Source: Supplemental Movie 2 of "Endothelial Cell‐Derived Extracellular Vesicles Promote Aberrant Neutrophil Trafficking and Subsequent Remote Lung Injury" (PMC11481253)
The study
The authors use mice and patient samples to study how neutrophils (PMNs) move into, within and out of blood vessels in sepsis, and how this relates to the lung. Sepsis is modelled in C57BL/6J mice by cecal ligation and puncture (CLP), in which the cecum is tied and punctured; control mice have sham surgery.

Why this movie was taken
It shows the lung of an anaesthetised CLP mouse, imaged by confocal intravital microscopy 12 h after the operation; a companion movie shows a sham mouse. Antibodies were injected intravenously about 30 min before imaging. Green is Ly6G, marking PMNs; red is CD31, marking the endothelium of the pulmonary microcirculation (display colours as given in the figure legend). Single panel. Images were taken at 30 s intervals; the printed clock, read as h:min:s, runs from 00:00:00 to 00:05:30 in the frames seen. Scale bar 50 µm.

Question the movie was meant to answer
How are PMNs distributed in the lung microcirculation of a CLP mouse, and how do they behave over several minutes?

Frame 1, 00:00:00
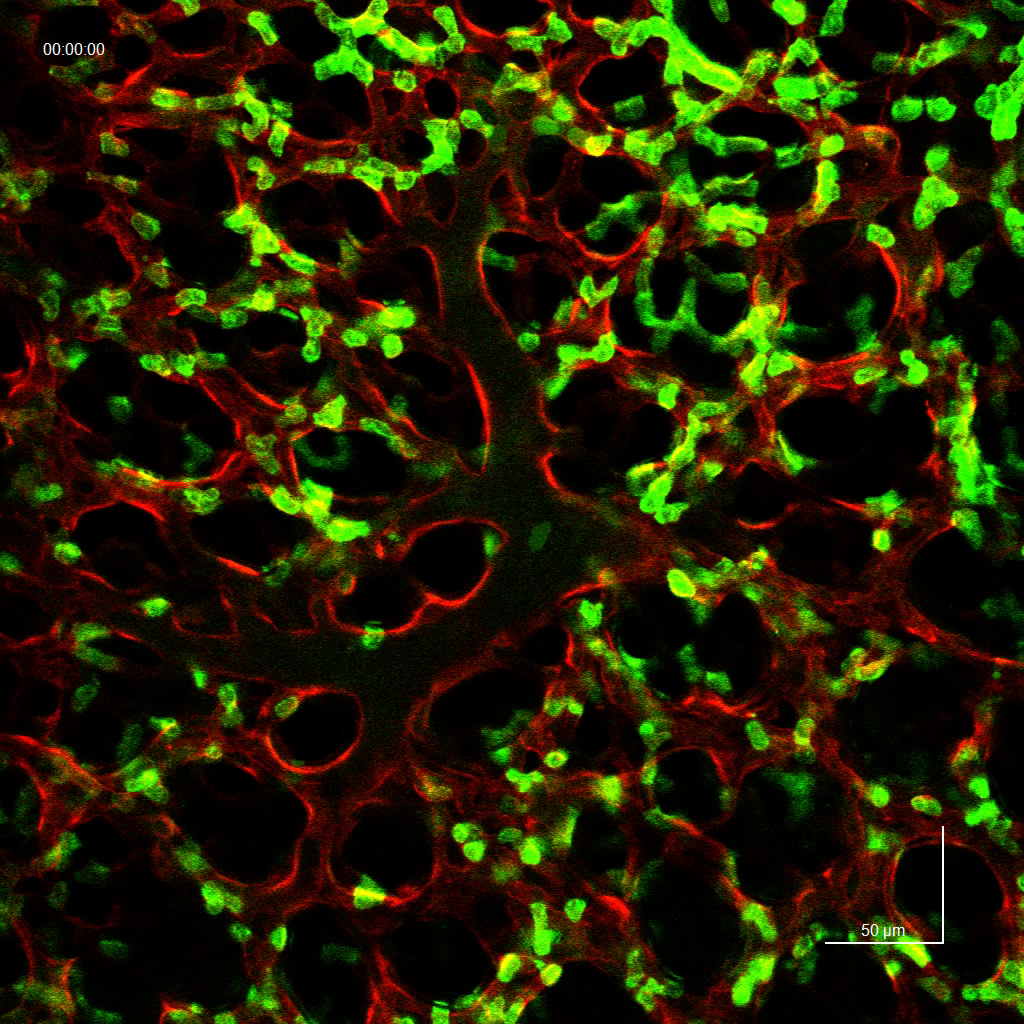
This is the living lung's gas-exchange bed: dark, rounded alveolar airspaces wrapped in a mesh of CD31-positive capillaries, with a wider branching vessel, arteriole or venule, running between them. Mouse PMNs are about as wide as these capillaries or wider, so even in healthy lungs they must deform to pass through (PMC12126238) and linger there as a marginated pool. In ARDS, including cases with septic shock, patient serum stiffens PMNs within an hour while effects on adhesion come more slowly (PMC4711060); either would favour trapping. The movie asks whether, 12 h after CLP, the PMNs keep moving, stay put or crawl.

At this moment the capillary bed is heavily loaded with Ly6G-positive PMNs. They lie singly, in short files and in tight clusters, and some form elongated or branched profiles that follow the capillary mesh over alveolar walls, probably several cells packed end to end. The load is uneven, with the densest clusters on one side of the wide vessel. That vessel's main lumen is nearly free of PMNs: it holds one faint cell profile, one brighter PMN lying against its wall, and a weak Ly6G haze, probably unbound antibody in plasma, so accumulation is concentrated in the narrow segments. Antibody given intravenously favours intravascular cells, and most PMNs follow CD31-lined walls, but one optical plane cannot exclude some outside vessels. Nor can one frame show arrest, or excess over sham.

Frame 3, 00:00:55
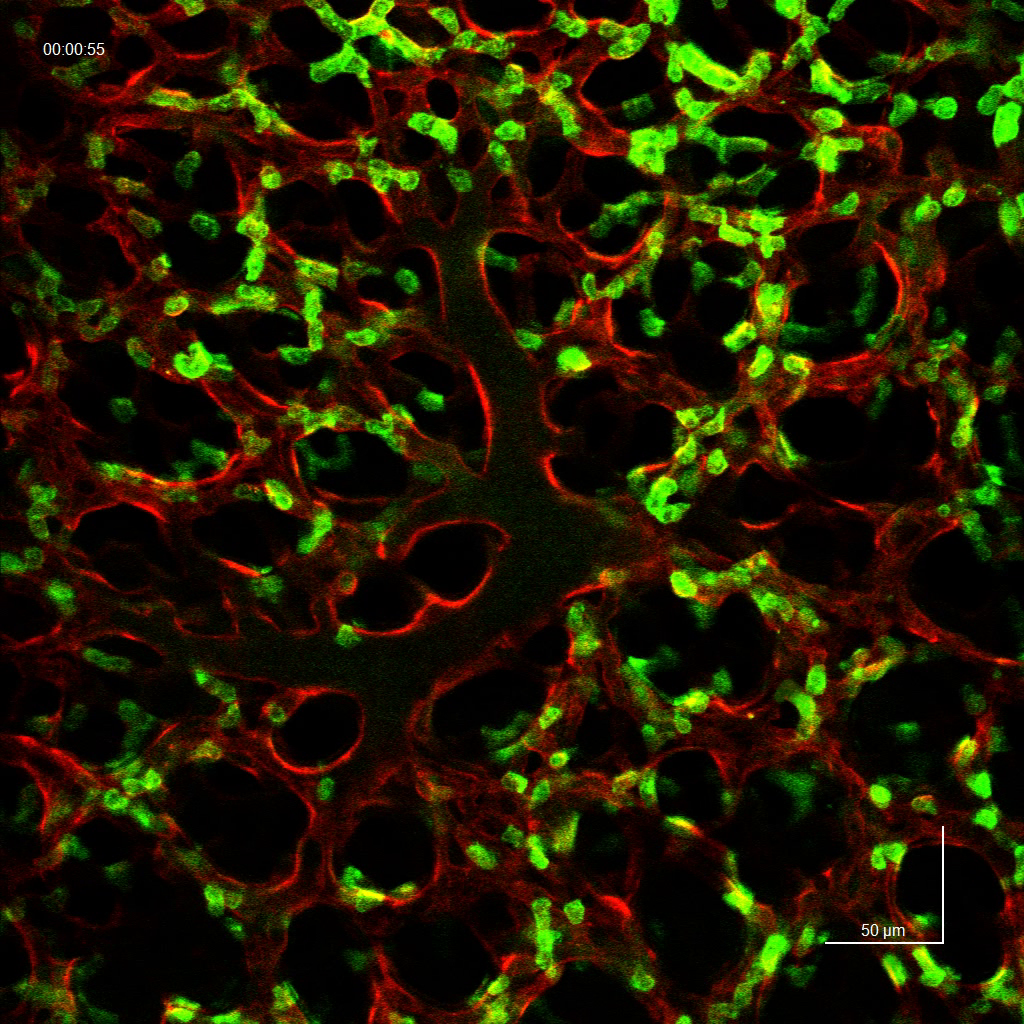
The septic capillary bed is still passing PMNs: over 55 s some hold their place while many neighbours move on, so this is a mixture of retention and traffic rather than uniform arrest. Only a little over half of the starting Ly6G-positive area is still occupied. The compact cluster and the bright single cell beside the wide vessel, and a curved cell on an alveolar wall, stay put. Meanwhile the branched file draped over one alveolus breaks into separate cells, and a dense column farther from the vessel thins to a loose single file. That supports the earlier guess that such profiles are PMNs packed end to end.

One PMN moves differently. The cell lying against the wide vessel's wall keeps its shape and creeps about 11 µm along that wall, slow enough for adhesive crawling and far slower than free transit, though slow rolling would look similar. Most other cells cannot be matched between frames, and blood flow probably pushes them from one narrow segment to the next. The CD31-lined walls barely shift, so refocusing is unlikely to explain the turnover. In the wide lumen, several faint PMNs appear midway and are gone by the end, as is the first one, consistent with free transit there. Departures are at least partly replaced elsewhere, and the bed stays heavily loaded.

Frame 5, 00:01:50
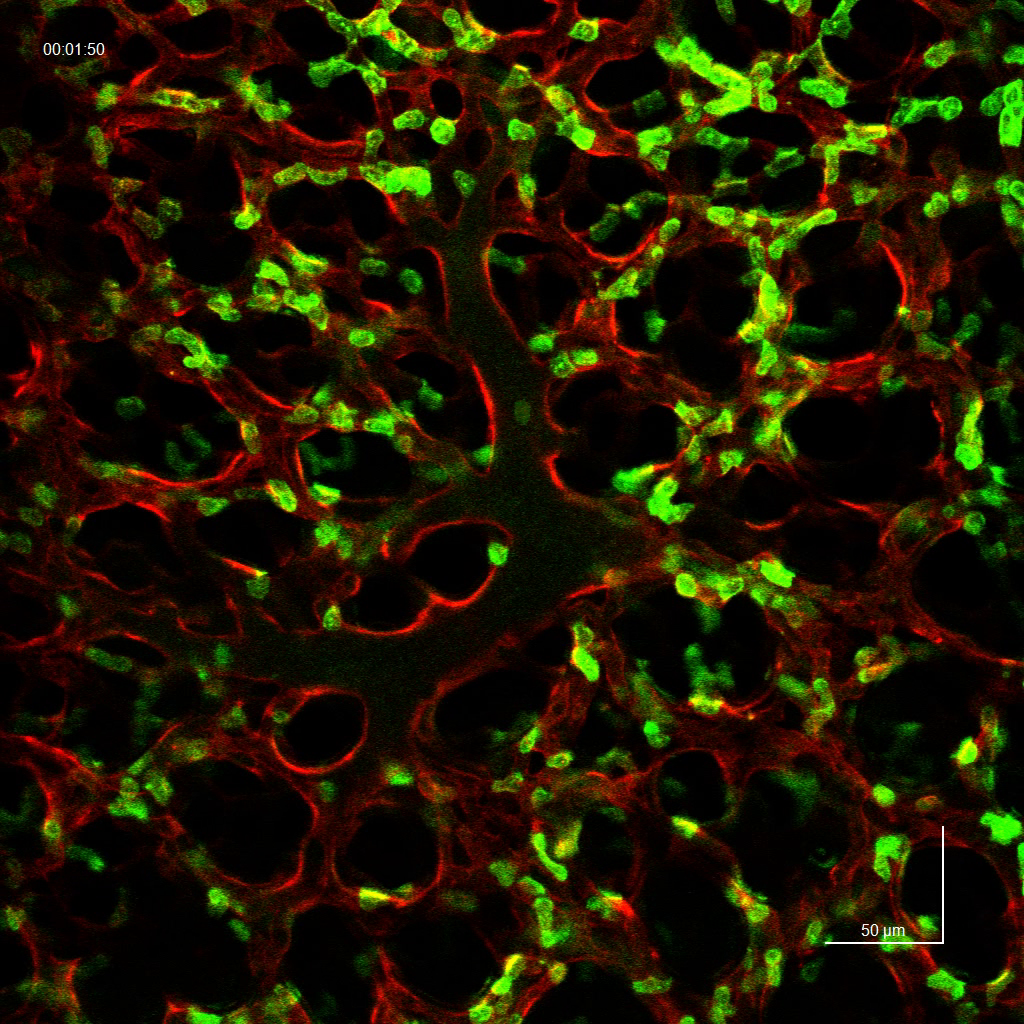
Some sites in the septic capillary bed now hold PMNs repeatedly, while others empty within half a minute, so retention looks local. The compact cluster beside the wide vessel has held for 110 s, shifting shape slightly, and gains a close neighbour. Farther from the vessel, a long PMN file lengthens as more cells join it. Slow or stuck PMNs probably narrow a segment so that followers queue, although adhesion between cells or to endothelium could look the same.

The PMN creeping along the wide vessel's wall keeps going at about 12 µm/min, rounds the edge of an alveolus and ends in the mouth of a small side branch, as a crawling cell holding on to endothelium would. Turnover continues elsewhere: two dense files on the opposite side of the vessel disperse, and a faint rod-shaped PMN along one alveolus leaves in steps. PMNs lodge within 30 s at two alveolar walls bordering the wide vessel, sites that were also occupied at the start, and stay to the end of this interval, probably in wall capillaries; one plane cannot show that they have crossed the endothelium. Another faint PMN appears in the wide lumen, again suggesting transit there. Overall load changes little, so arrivals roughly match departures.

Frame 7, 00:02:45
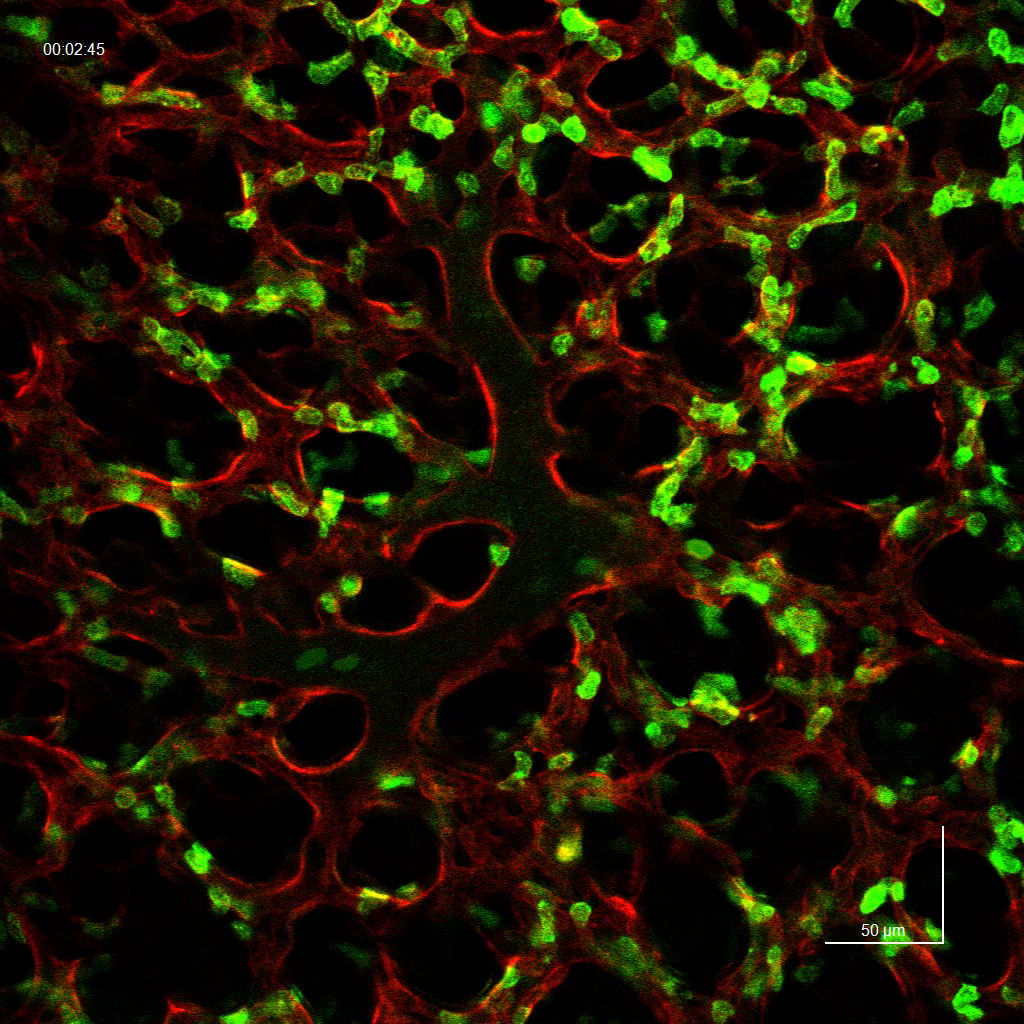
The septic capillary bed shows that even dense PMN queues can be temporary. The long file far from the wide vessel stays continuous for about half a minute, then resolves by the end of the interval into a chain of separate cells, as if a slow cell or narrow segment had released its followers. That favours reversible jamming over firm aggregation there, though weak adhesion could also let go. The bright single PMN beside the wide vessel, fixed for the first 110 s, also leaves within half a minute.

Elsewhere retention persists. The compact cluster beside the vessel loses its detached neighbour but extends into a file reaching back into the mesh, so newly arriving PMNs are probably queuing behind it. The two PMNs at alveolar walls bordering the vessel remain in place, and another flattens along a wall and stays. Bright PMNs start to gather where the wide vessel narrows into the mesh, and others on one alveolar wall and in nearby capillaries. The creeping PMN slows inside its side branch, where a second cell joins it.

Two faint, oval PMNs aligned with the wide lumen appear only in the last frame, consistent with rapid transit. Narrow capillaries therefore remain the main sites of retention, with replacement keeping the bed heavily loaded.

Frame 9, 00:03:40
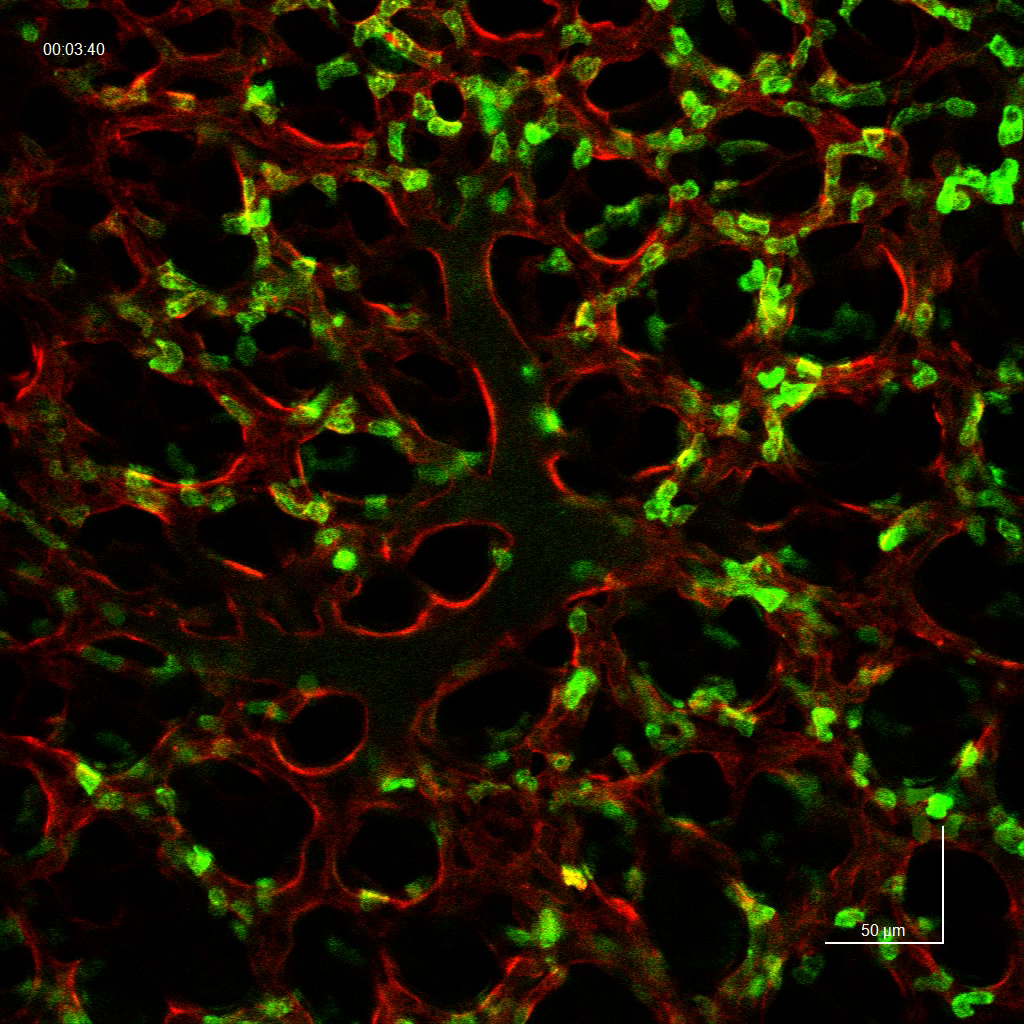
The septic capillary bed sheds PMNs from sites that had looked stable, so retention there lasts minutes rather than being permanent. The compact cluster beside the wide vessel keeps its core, but the file behind it thins into separate cells. The flattened PMN leaves its alveolar wall within about half a minute, and one of the two PMNs on walls bordering the vessel fades from its site while the other remains. Farther out, a dense cluster disappears as a similar one appears about 30 µm away, then shrinks. Flow probably carried some cells as a group, though separate departure and arrival would look the same.

Several faint, oval PMNs appear together in the wide lumen midway and are gone by the end, suggesting a burst of transit. Two PMNs then appear near its wall, one much brighter than the free cells. That one may be slowing or tethering to endothelium, but a single time point cannot show adhesion or exclude a wall capillary.

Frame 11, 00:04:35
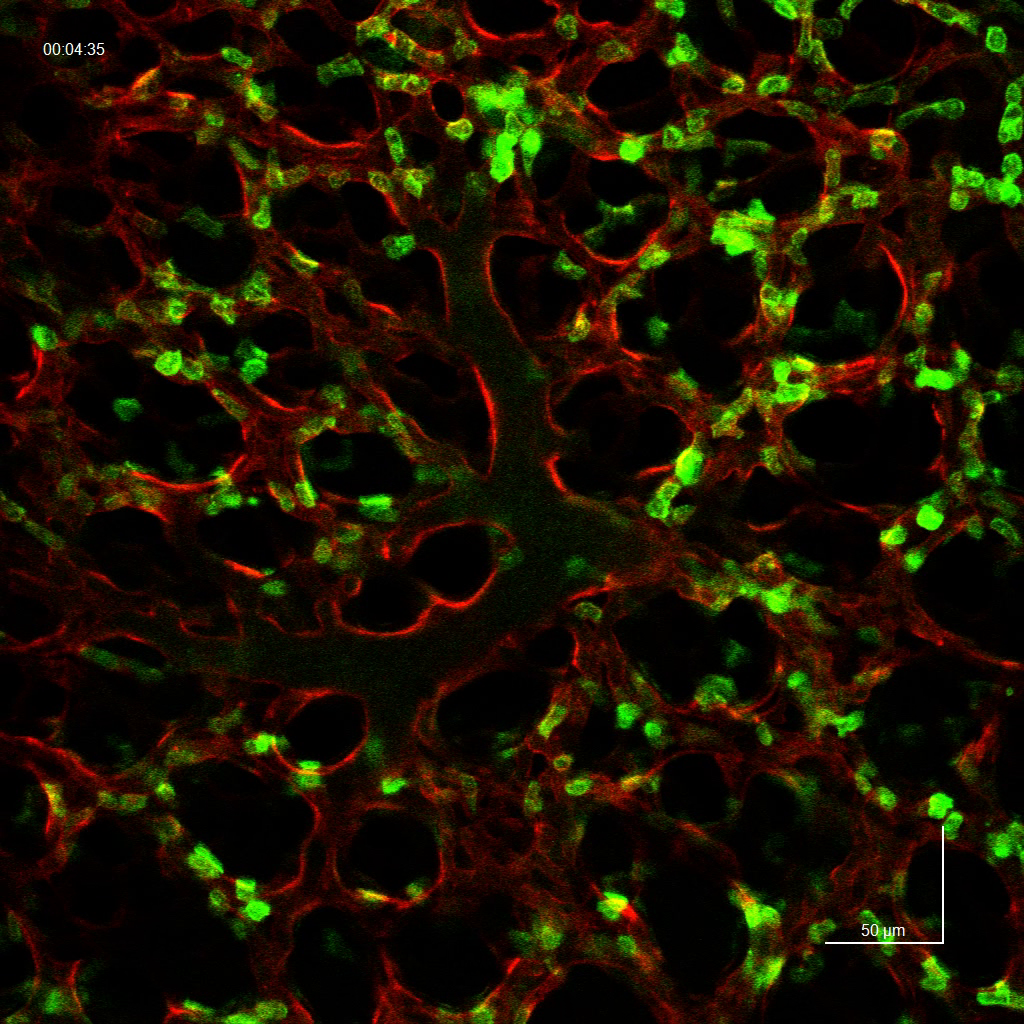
The septic capillary bed is redistributing its PMNs: some sites fill within a minute while others drain, and the overall load stays high. PMNs gather in steps where the wide vessel narrows into the mesh, and a few cells on one alveolar wall grow into a dense cluster. The adjoining column thins at the same time, and a large, distant cluster holds for about half a minute before opening into separate cells. These exchanges fit flow feeding temporary jams, although adhesion between PMNs could slow their release.

The compact cluster beside the vessel keeps its core, now for over four and a half minutes, and a bright PMN lodges right behind it, again suggesting a queue.

The bright PMN near the lumen wall dims by midway and is gone by the end. It probably paused rather than adhering firmly, though leaving the focal plane would look similar. A faint PMN at the lumen's edge stays throughout, so cells near this wall are not all in rapid transit.

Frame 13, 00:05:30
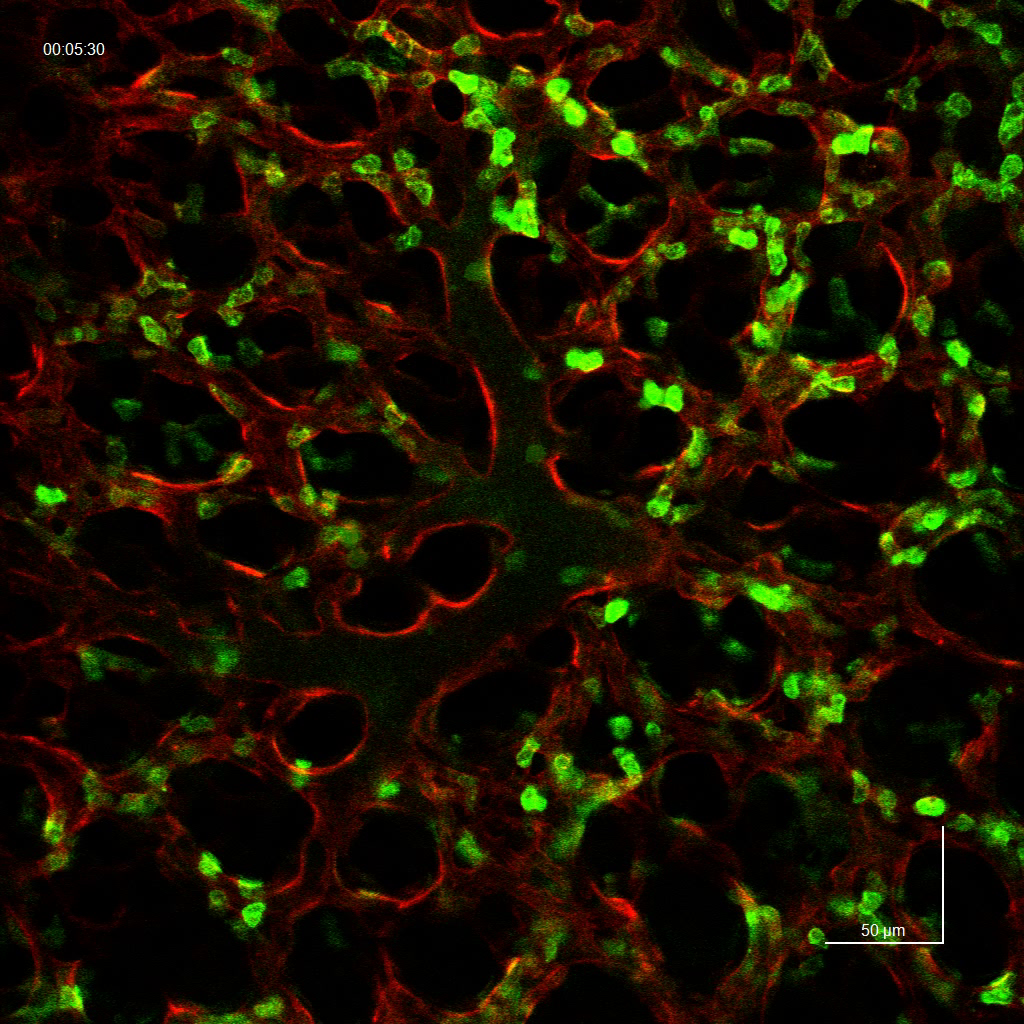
The septic capillary bed is still trading PMNs between sites, and the jams look reversible. The dense cluster on one alveolar wall breaks up within about half a minute; the adjoining column then refills, reversing the last exchange. Flow may have pushed some of the same cells along, but they cannot be matched. Where the wide vessel narrows into the mesh, the large aggregate opens into a looser file while a bright cluster lodges nearby and stays. Two bright pairs end up on one alveolar wall beside the vessel, one where a single PMN had lodged, as if a slow cell had caught a follower.

The compact cluster's core has now held for the full five and a half minutes, although the bright PMN behind it narrows and dims. In the wide lumen, several faint PMNs appear only briefly, while at least three hold near its edges, perhaps tethered to endothelium. Across the movie, brief trapping and continual replacement, with few lasting arrests, keep the bed loaded: no more than about a seventh of the Ly6G-positive area present at the start stays occupied at every time point. The companion sham lung has roughly a tenth of this Ly6G-positive area and few files, which fits CLP loading the bed, though that is one field in each condition.

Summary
The septic lung's CD31-positive capillary mesh behaves as a leaky trap for Ly6G-positive PMNs. Its segments are about as narrow as the cells, so a slow PMN probably delays those behind it. At 00:00:00 the mesh is crowded with single cells, files and clusters, while the wide vessel is nearly empty. By 00:00:55 some files have broken up while other cells hold. At 00:01:50 followers gather at occupied sites, and by 00:02:45 a long file opens into separate cells, favouring reversible jamming over firm aggregation. From 00:02:45 bright PMNs collect where the wide vessel narrows into the mesh, and from 00:03:40 to 00:05:30 clusters form and disperse within about a minute. The core of one compact cluster holds its site throughout. Faint PMNs pass briefly through the wide lumen, and a few stay near its edge late on. One PMN creeps about 24 µm along the wide vessel's wall and into a side branch by 00:02:17, at about 12 µm/min. Ly6G signal falls over the movie, but PMNs that stay put dim at least as fast, so lasting loss of cells is not shown; arrivals keep the bed well populated. Flow probably drives most movement; the creeping cell suggests that crawling also occurs.

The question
PMNs are spread unevenly through the capillary mesh, as single cells, files and clusters, and are sparse in the wide vessel (00:00:00, 00:02:45). They behave as a mixture: many sites change occupants within 30–60 s, files form and dissolve (00:01:50 to 00:02:45), and a minority of sites stay occupied to 00:05:30. The sham movie has roughly a tenth of the Ly6G-positive area and few files, yet its PMNs also come and go and some hold for minutes. Heavy loading and queuing therefore set this CLP field apart, not retention itself, although one field each cannot give a general effect. The movie answers distribution clearly but behaviour only partly. At 30 s intervals most cells cannot be matched, so typical speeds, dwell times and the frequency of crawling remain uncertain, and an occupied site may have exchanged cells. One plane cannot settle whether any PMNs have left the vessels.

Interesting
1. PMNs that hold still dim by about a tenth per frame, roughly two-thirds over the movie, such as one flattened on an alveolar wall, while bright cells appear at new sites; CD31 dims by only a quarter. Resident cells probably photobleach, making brightness a rough clock of dwell time; Ly6G loss or focus drift are alternatives. Confidence: high for dimming, moderate for the clock. Test: photoconvert PMNs and track them, varying laser exposure.

2. PMNs build up from 00:02:45 at the junction where the wide vessel narrows into the mesh; Ly6G coverage there about doubles by the end despite dimming. If this vessel is an arteriole, the capillary entrance may be a jamming point that diverts flow; if a venule, the cells are gathering at an exit. An unlabelled cell could also head a queue: after kidney injury, lung PMN trains form behind a classical monocyte (PMC12077900). Confidence: high for accumulation, low for cause. Test: image flow with fluorescent beads at video rate, with monocytes labelled.

3. A branched Ly6G profile lying across one airspace holds its site from 00:00:00 to 00:05:30 while neighbours turn over, though its limbs separate, rejoin and extend. It may be PMNs held in wall capillaries seen face-on, or cells in the airspace. Confidence: high for persistence at the site, low for location. Test: z-stacks with a plasma dye, then integrin blockade.

